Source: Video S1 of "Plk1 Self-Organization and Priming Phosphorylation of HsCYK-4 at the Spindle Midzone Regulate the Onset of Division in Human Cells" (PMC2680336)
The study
The authors use human retinal pigment epithelial (RPE) cells whose own PLK1 gene is deleted and replaced by an analog-sensitive version (Plk1as), which the drug 3-MB-PP1 inhibits. They add second, drug-resistant forms of Plk1 to ask how the kinase's activity and location matter in late mitosis.

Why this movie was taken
It shows Plk1as/cat cells, which carry Plk1as plus a FLAG-tagged, drug-resistant Plk1 catalytic domain lacking the Polo-box domain, the part that docks Plk1 onto partner proteins. Cells were held in prometaphase with monastrol, released for 60 min into drug-free medium, then given 3-MB-PP1 and filmed. Single panel, phase contrast, with no fluorescent marker shown. The printed clock runs from -08 to 69, apparently minutes, about 2 min per frame. The paper gives time 00 as drug addition and start of imaging in the matching figure, but anaphase onset in a related analysis, so the zero point here is unsure. No scale bar is visible.

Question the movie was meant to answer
How do cells behave and change shape during and after mitosis when their only uninhibited Plk1 is the catalytic domain alone?

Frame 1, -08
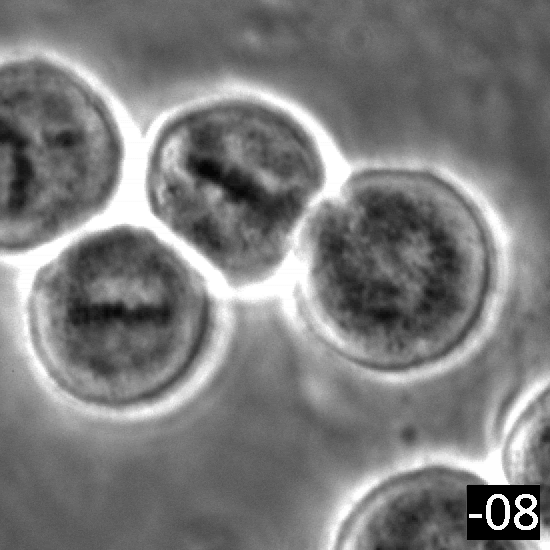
These human RPE cells are in mitosis, and most of those in view have assembled or are assembling the bipolar spindle that monastrol had denied them by blocking the kinesin Eg5. Two central neighbours hold their condensed chromosomes in a dense bar across the cell middle, a metaphase plate seen edge-on. The cell at the left edge has a similar bar plus a separate dark clump, possibly unaligned chromosomes. The large cell shows only a mottled interior, so it may be in prometaphase or have its plate tilted toward us; a clear zone separates its granular cytoplasm from its thin outer edge. All are rounded, as expected when a tensed actomyosin cortex and osmotic pressure act together. None has an equatorial furrow, though the large cell is slightly notched where it meets its neighbour.

Normally, cohesin cleavage separates the sister chromatids, and the anaphase midzone then helps tell the cortex where to cut. From other work, Plk1 docks there through its Polo-box domain and phosphorylates the centralspindlin subunit HsCyk-4, so that the RhoA activator Ect2 binds it (PMC2680334). RhoA then drives the equatorial actomyosin ring.

Here 3-MB-PP1 silences full-length Plk1as, leaving an active catalytic domain that cannot dock. The movie therefore asks whether kinase activity without targeting can support cleavage and orderly shape change. Whether the drug is already present at -08 is uncertain.

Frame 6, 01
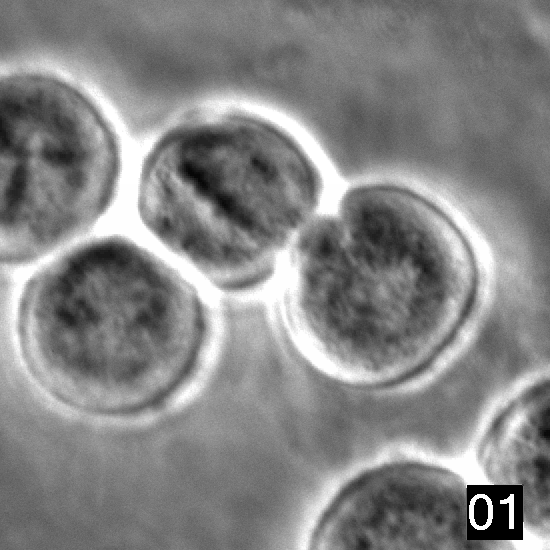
The spindle in the upper central cell still holds its chromosomes at metaphase: the plate persists for nine minutes, blurring only at -04 and pivoting by roughly ten degrees, with no sister separation. Spindle turning by motors pulling on astral microtubules is a likely cause.

Its lower neighbour loses its straight plate. The bar bends at -06, fades by -02, then leaves two diffuse clumps spaced along the old plate's length. Ordinary anaphase would part chromatids across that line, so spindle tilting out of focus or loss of alignment are alternatives to anaphase on a rotated spindle. The whole field steps sideways and brightens abruptly between -00 and 01, as a change of medium would cause, so the drug was probably added then. If so, this plate was lost before the drug arrived.

The left-edge cell now shows chromosome arms meeting around a pale centre, so the clump may belong to a branched plate on a multipolar spindle.

The large cell's notch is now deeper and one-sided. Local cortical contraction could cause this, but so could its neighbour's contact. Without visible chromosome separation, I would not call it a cytokinetic furrow.

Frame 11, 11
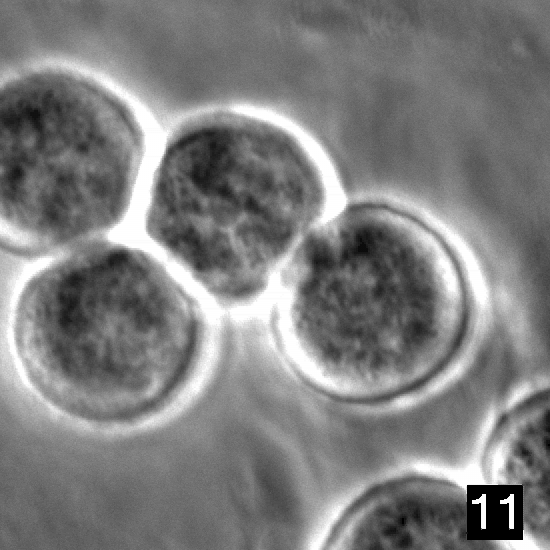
The chromosomes keep shifting on unstable or tilting spindles, and no cell has yet clearly entered anaphase. The upper central cell holds its plate until clock 09, then shows only mottled chromatin at 11. Its plate had already blurred at 07 and sharpened again, so the spindle probably rocks through the focal plane. Sister separation is possible at 11, but I see no paired chromatid masses, pole-to-pole elongation or equatorial furrow.

In the left-edge cell, two arms of the branched plate line up as one long bar by 05, while the third arm fades but stays traceable on the inner side through 09. All arms blur by 11. A branched plate on a multipolar spindle that is tilting in the focal plane would look like this; poles clustering into a bipolar spindle is less well supported. The lower neighbour keeps one off-centre clump until 09, then loses it.

The large cell's notch shallows and nearly closes as the cell rounds up, favouring transient cortical contraction or neighbour contact over committed cleavage. Whether undocked Plk1 activity supports furrowing remains untested here.

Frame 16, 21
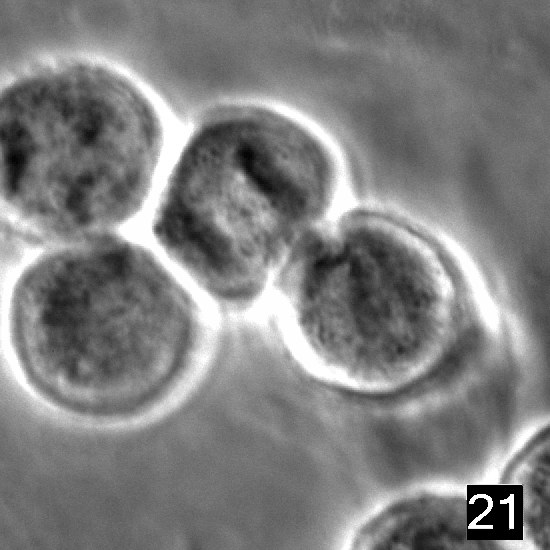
The upper central cell enters anaphase, splitting its sister chromatids into two sets. The mottled chromatin at 11 was probably the first separation, because a pale gap crosses it at 13 and two parallel dark bars flank the gap by 15. The sets are already almost half a cell diameter apart at 13, gain about a tenth more by 17, then hold steady. Separase has presumably cut cohesin, and spindle microtubules have pulled the sets poleward. The clear zone between them is where midzone bundles should form, yet no equatorial furrow is evident at 21. That may be too early to call a failure to activate RhoA.

In the left-edge cell, three chromatin masses surround a pale centre from 13 and stay apart to 21. This fits the branched plate of earlier frames coming apart in a multipolar anaphase. The lower neighbour shows no clear separation. The large cell's notch now continues inward as a dark line, with streaked chromatin beside it, but I cannot identify sister sets.

These staggered timings show that clock zero was not anaphase onset for the upper central cell, which fits drug addition better.

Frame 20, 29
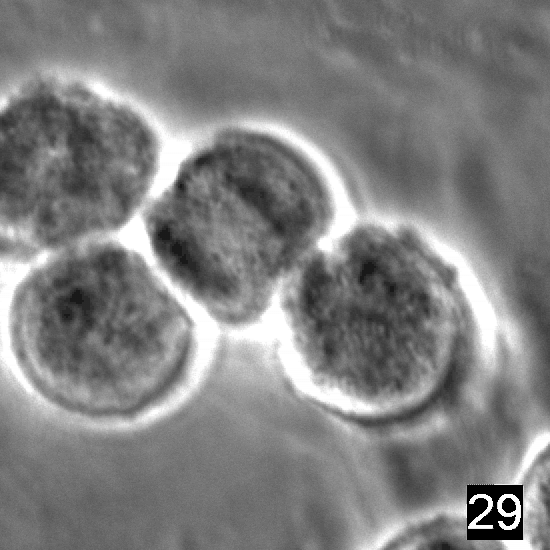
The upper central cell is now stuck in an anaphase-like shape: its chromatids separated, but its cortex has not followed. The two sets gain only about another tenth in spacing from 21 to 29, with one pressed near the cortex, and the broad clear zone between them narrows nowhere. In other human cells, Plk1 inhibition spares chromatid movement but blocks anaphase spindle elongation and furrowing, whereas untreated HeLa cells contract clearly within 15 minutes of anaphase onset (PMC1853238). About 16 minutes have passed here, and in the companion movie of cells with furrowing rescued, one cell shows a waist about 8 minutes after its sets part. The missing furrow is now meaningful, and fits weak RhoA activation when the active kinase domain cannot dock at the midzone. Phase contrast cannot show RhoA or Ect2 directly.

In the left-edge cell, the two inner masses join into one thick bar by 25–27, while the third stays apart across a pale zone; all blur by 29. Probably this cell is also in anaphase without a furrow, with two chromatid groups joining or overlapping. Its cortex, and that of the large cell, roughens with small bumps, probably early mitotic exit. The large cell's notch is deepest near 25, with dark material on both sides, then shallows without crossing the cell. The lower neighbour stays round.

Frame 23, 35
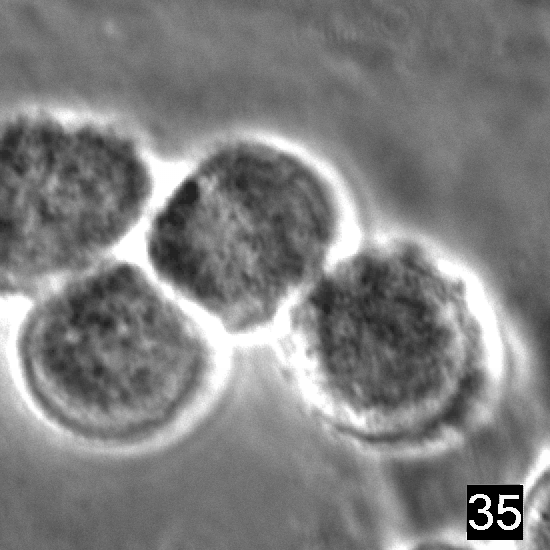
The upper central cell is leaving anaphase without dividing: about 22 minutes after its sister sets began to part, its equator still shows no furrow and its outline has become rounder. The set against the cortex stays dark but breaks into lumps, while its partner loses its sharp bar by 33 and fades into mottled cytoplasm by 35. Early decondensation as Cdk1 activity falls could explain the fading, but so could tilting out of focus, especially as only one set is affected.

The large cell's notch closes by 35 without cutting through, which further supports transient contraction or neighbour contact over a committed furrow. Its margin, however, grows more ragged, and the left-edge cell also stays rough. This probably reflects small blebs or ruffles from cortical activity not focused into an equatorial ring, though ordinary mitotic exit could roughen the surface too.

The lower neighbour's dark clump disperses between 31 and 35, yet its cortex stays smooth and round, so it has probably not reached the same stage.

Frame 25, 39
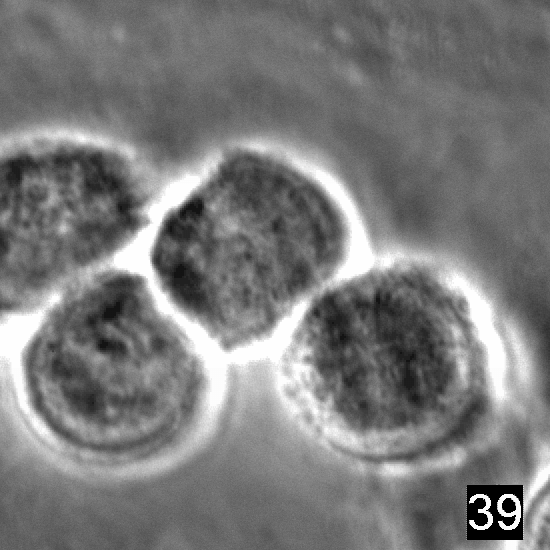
The upper central cell still does not cleave, about 26 minutes after its sister sets began to part. Its cortex now bulges into blunt corners at both ends of the clear zone, where a furrow should pull inward. This fits cortical tension that is not focused at the equator, though its neighbours may be flattening its sides. The set against the cortex stays dark and splits into two lumps joined by a paler stretch, so its chromatin is not yet fully decondensed; the partner remains indistinct.

The lower neighbour's chromosomes reappear as dark clumps at 37 and 39. Their dispersal at 35 was therefore probably movement out of focus, and this cell is likely still mitotic, without clear sister sets.

In the large cell, two dark bands flank a paler strip at 39, possibly separating sisters, but one frame cannot establish anaphase. Its outer margin smooths, weakening my reading of progressive roughening. The left-edge cell stays rough and tapers to a point toward its neighbour, without furrowing.

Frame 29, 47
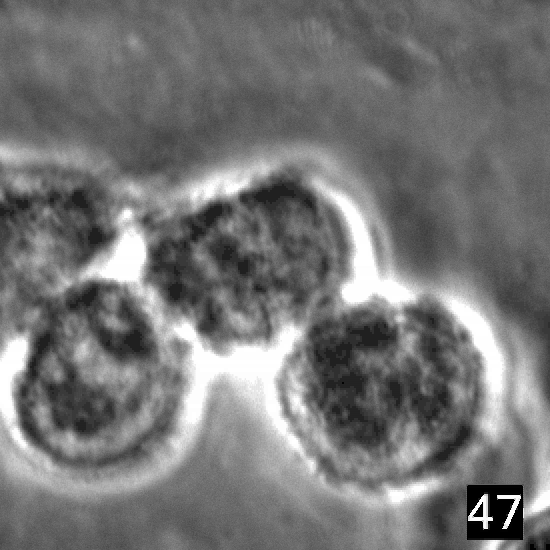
The lower neighbour apparently enters anaphase, separating its chromatin into two masses while its cortex stays uncleaved. Its irregular clumps at 39–41 begin to resolve at 43, and by 45–47 a broad pale zone divides one mass beside the upper central cell from another on the far side. Separase and the spindle therefore appear to be working, though the cell remains rounded without a lasting furrow. Only a few minutes have passed, so furrow failure cannot yet be judged.

In the large cell, the two dark bands still flank a pale strip at 41, then lie about one and a half times farther apart at 43 and hold that spacing to 47. This is probably anaphase, though granular cytoplasm makes the bands hard to assign to chromatin. Shallow dents at the ends of the pale zone at 47 could be weak furrowing, but neither is deep.

The upper central cell, about 34 minutes after separation began, changes shape without cleaving: its outer side flattens and slightly indents from 43, a corner protrudes, and its margin is lumpy by 47. This fits cortical contractility unfocused by a midzone signal. Fine strands now span toward the left-edge cell, probably protrusions or retraction fibres.

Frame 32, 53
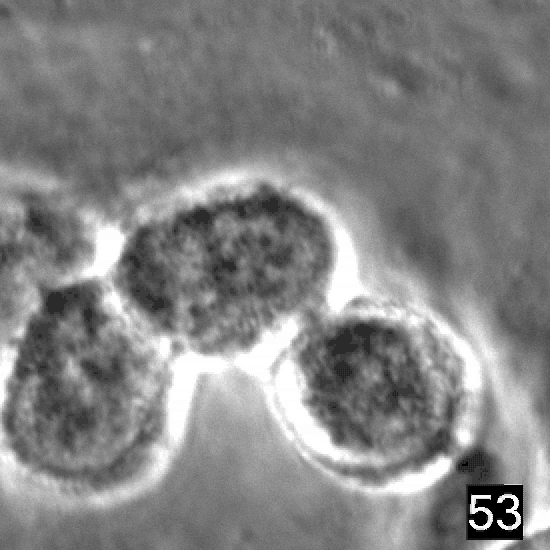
The lower neighbour changes shape sharply after its chromatin separates, but does not cleave. At 49 a narrow pale line runs obliquely between its two masses, with a small lobe at its inner end. This could be a brief cortical fold or partial ingression, or the midzone gap seen edge-on. By 51 only a bright remnant is left, and by 53 the cell is one pear-shaped body, tapered toward the left-edge cell, with mottled chromatin. If it was a furrow, it was not sustained, as expected if RhoA activation is weak or unfocused.

The upper central cell, about 40 minutes after separation, loses its corner and flattened side and relaxes into an undivided oval, so that deformation was reversible.

The large cell loses its dents and becomes one smooth round body by 53, with no pale zone left between the two bands. The clear zone inside its thin outer edge, narrower around 43–47, widens again to about what it was at 21–37. Its granular cytoplasm has therefore drawn back from the edge once more, perhaps as the cortex contracts or focus changes. The left-edge cell loses height and halo, so it is probably already flattening, the first to do so.

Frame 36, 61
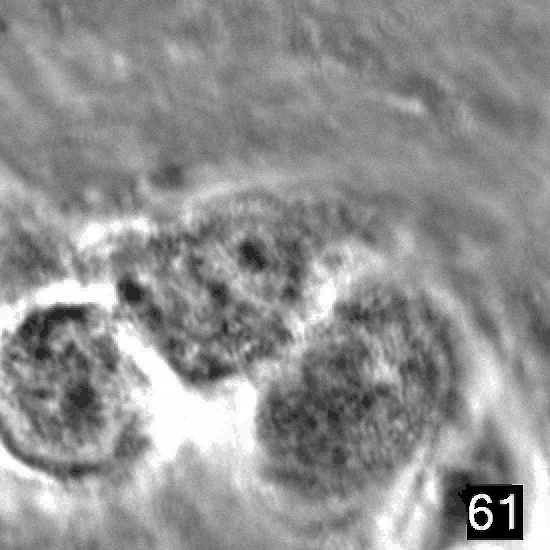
The upper central cell, about 48 minutes after its sister sets began to part, leaves mitosis as one undivided cell with two well-separated dark masses. At 57–59 two dark bars lie at opposite sides of the cell, one beside the lower neighbour and one on the far side, in the arrangement of the original sister sets. They are probably those sets back in focus, which would make the cell binucleate once nuclei re-form. By 61 they have shrunk to compact spots, probably chromatin decondensing. No furrow forms in the pale region between them. The smooth oval turns angular from 57, then loses much of its halo as a thin sheet spreads from its outer side. Falling Cdk1 activity probably lets it flatten and rebuild adhesions.

In the large cell, granular cytoplasm fills the long-standing clear zone, leaving only a slit at 57 and almost none by 59. The cell then broadens and loses its halo, so it too is spreading.

The lower neighbour instead retracts its taper and stays rounded, with a small bulge at 59, possibly a bleb. Some 16–18 minutes after separation began, it has no furrow, strengthening the case for cleavage failure. At 61 dark material lies beneath its upper cortex, with a separate dark patch near its centre. The left-edge cell fades and flattens.

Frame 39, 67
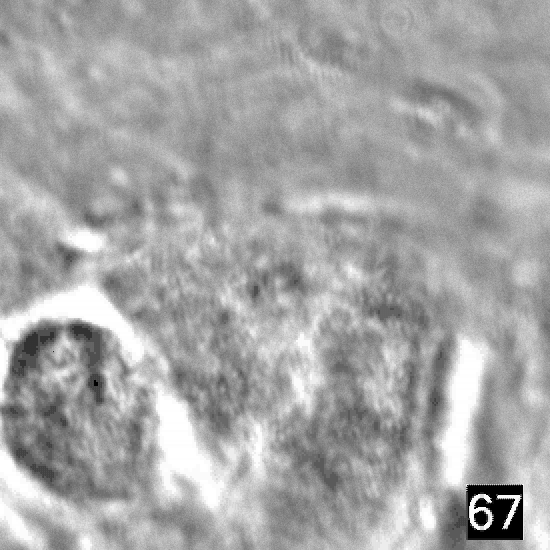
The upper central and large cells continue leaving mitosis by flattening, still with no furrow. In the upper central cell, about 54 minutes after its sister sets parted, cytoplasm extends into the gap below it, its halo fades and its border with the large cell blurs to a pale strip. Renewed adhesion and a relaxing cortex probably drive this. Its compact dark spots, on opposite sides of the cell at 63, shrink or fade by 67, which fits continued decondensation of two chromatin groups, though thinning also lowers phase contrast. I see no nuclear outlines, so two nuclei cannot be confirmed. A steep bright edge appears beside the large cell at 65, perhaps local retraction of it or a neighbour.

The lower neighbour, now about 22–24 minutes past separation, keeps dark material beneath its upper cortex and a second, compact dark spot deeper inside, very dark at 63 and still visible at 67. The two could be its separated chromatin masses within one cell, although the spot could also be a dense vesicle. By 67 the cell is longer, with a softer lower margin, so spreading may be starting there. It remains one body, so undocked kinase activity has not visibly supported cleavage.

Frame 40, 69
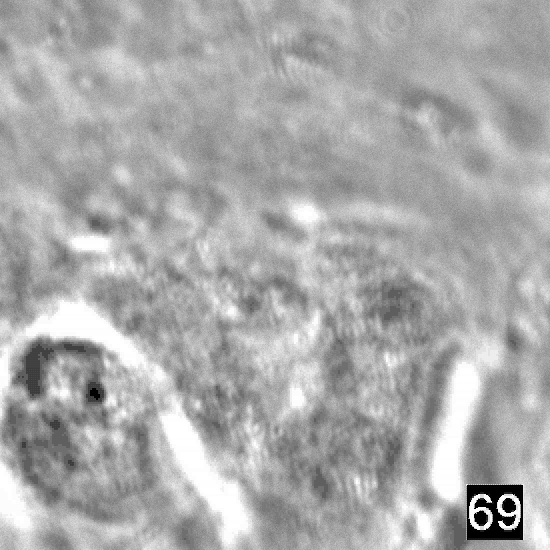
The lower neighbour ends the movie as one rounded body, about 24 to 26 minutes after its chromatin separated. Its dark material rearranges beneath the upper cortex: two patches at 67 become one thick patch on the side and a thin rim along the top. The compact spot deeper inside, present since the early sixties, is sharp and very dark again, so it is a lasting structure that moves in and out of focus. The patch and spot could be chromatin masses turning as the cell shifts, but the spot could also be a dense vesicle. The lower margin stays soft, consistent with early spreading.

The upper central and large cells remain flattened and undivided, with no change beyond flicker and no nuclear outlines.

The movie thus shows two cells that separated chromatin and did not cleave, and probably two more, while their cortices still deformed. This fits the idea that Plk1 must dock, most likely at the midzone, and not just be active, to direct RhoA-driven furrowing. RhoA itself is unseen, however, and the movie includes no control cells.

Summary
These RPE cells finish chromosome separation but not cleavage. Normally, cohesin loss frees the sister chromatids, and the anaphase midzone then helps direct RhoA to build an equatorial actomyosin ring. From other work, Plk1 docked at the midzone promotes this by phosphorylating HsCyk-4 so that Ect2 binds (PMC2680334).

At -08 the cells are rounded and mitotic, with metaphase plates in the two central cells. The upper central cell's sister sets are apart at 13 and clear at 15–27. Their spacing grows only from about 0.46 to 0.56 of the cell's length by 27, then stops, and no equatorial furrow forms. At 57–59 two dark bars, probably the same sets, lie on opposite sides of one undivided cell, which flattens from 61. Its lower neighbour separates its chromatin at 43–47. A brief oblique line at 49 may be partial ingression, but the cell is pear-shaped by 53, rounds again and remains one body at 69. Two more cells probably enter anaphase without cleaving: the left-edge cell, whose branched plate gives three masses at 13–23, and the large cell, whose two bands move apart at 41–43. The large cell's notch deepens to about 25 and closes by 37 without cutting through.

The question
With only the catalytic domain uninhibited, cells can separate chromatin, deform their cortex and flatten, but none in view completes cleavage. Frames 15–39 and 57–59 show this best for the upper central cell, and 45–69 for its lower neighbour. This matches acute Plk1 inhibition in other cells, which spares chromatid movement but blocks anaphase spindle elongation and furrowing (PMC1853238). In the companion movie, where the catalytic domain is fused so that furrows are rescued, one cell has a waist about 8 minutes after its sets part and is two-lobed at about 10. Two later cells there also cleave, although one that had parted its sets by time zero does not. The failure here is therefore not due to phase contrast hiding furrows, nor to the drug or the culture conditions alone.

This fits a need for Plk1 docking, but the movie cannot prove it. The catalytic domain's level and activity are unseen, RhoA is unlabelled, and two nuclei were not resolved. How docking works is also less settled than the simple model: human cells whose ECT2 cannot bind centralspindlin, and so does not concentrate at the midzone, still divide (PMC5177604). Midzone Plk1 may therefore act through more than Ect2 recruitment.

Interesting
1. The two central cells separate chromatin about 30 minutes apart, although both show plates at -08. The later cell loses its straight plate between -06 and -02, before the field jump at 00–01 that probably marks drug addition, so the drug is unlikely to have caused that loss. Poor attachment after monastrol, with a prolonged checkpoint, is possible. Confidence: high for the delay, low for the cause. Test: film labelled kinetochores and Mad2, with and without 3-MB-PP1.

2. The left-edge cell's branched plate becomes three masses around a pale centre, and the two inner masses then join. A multipolar spindle left over from monastrol release could do this. Confidence: moderate. Test: label centrosomes and tubulin through release.

3. In the upper central cell, the set beside the cortex stays dark at 33–39 while its partner fades, yet a bar reappears on each side at 57–59. Tilt or focus therefore explains the fading better than uneven decondensation. Confidence: moderate. Test: histone and nuclear envelope markers in z-stacks, which would also show whether two nuclei form.

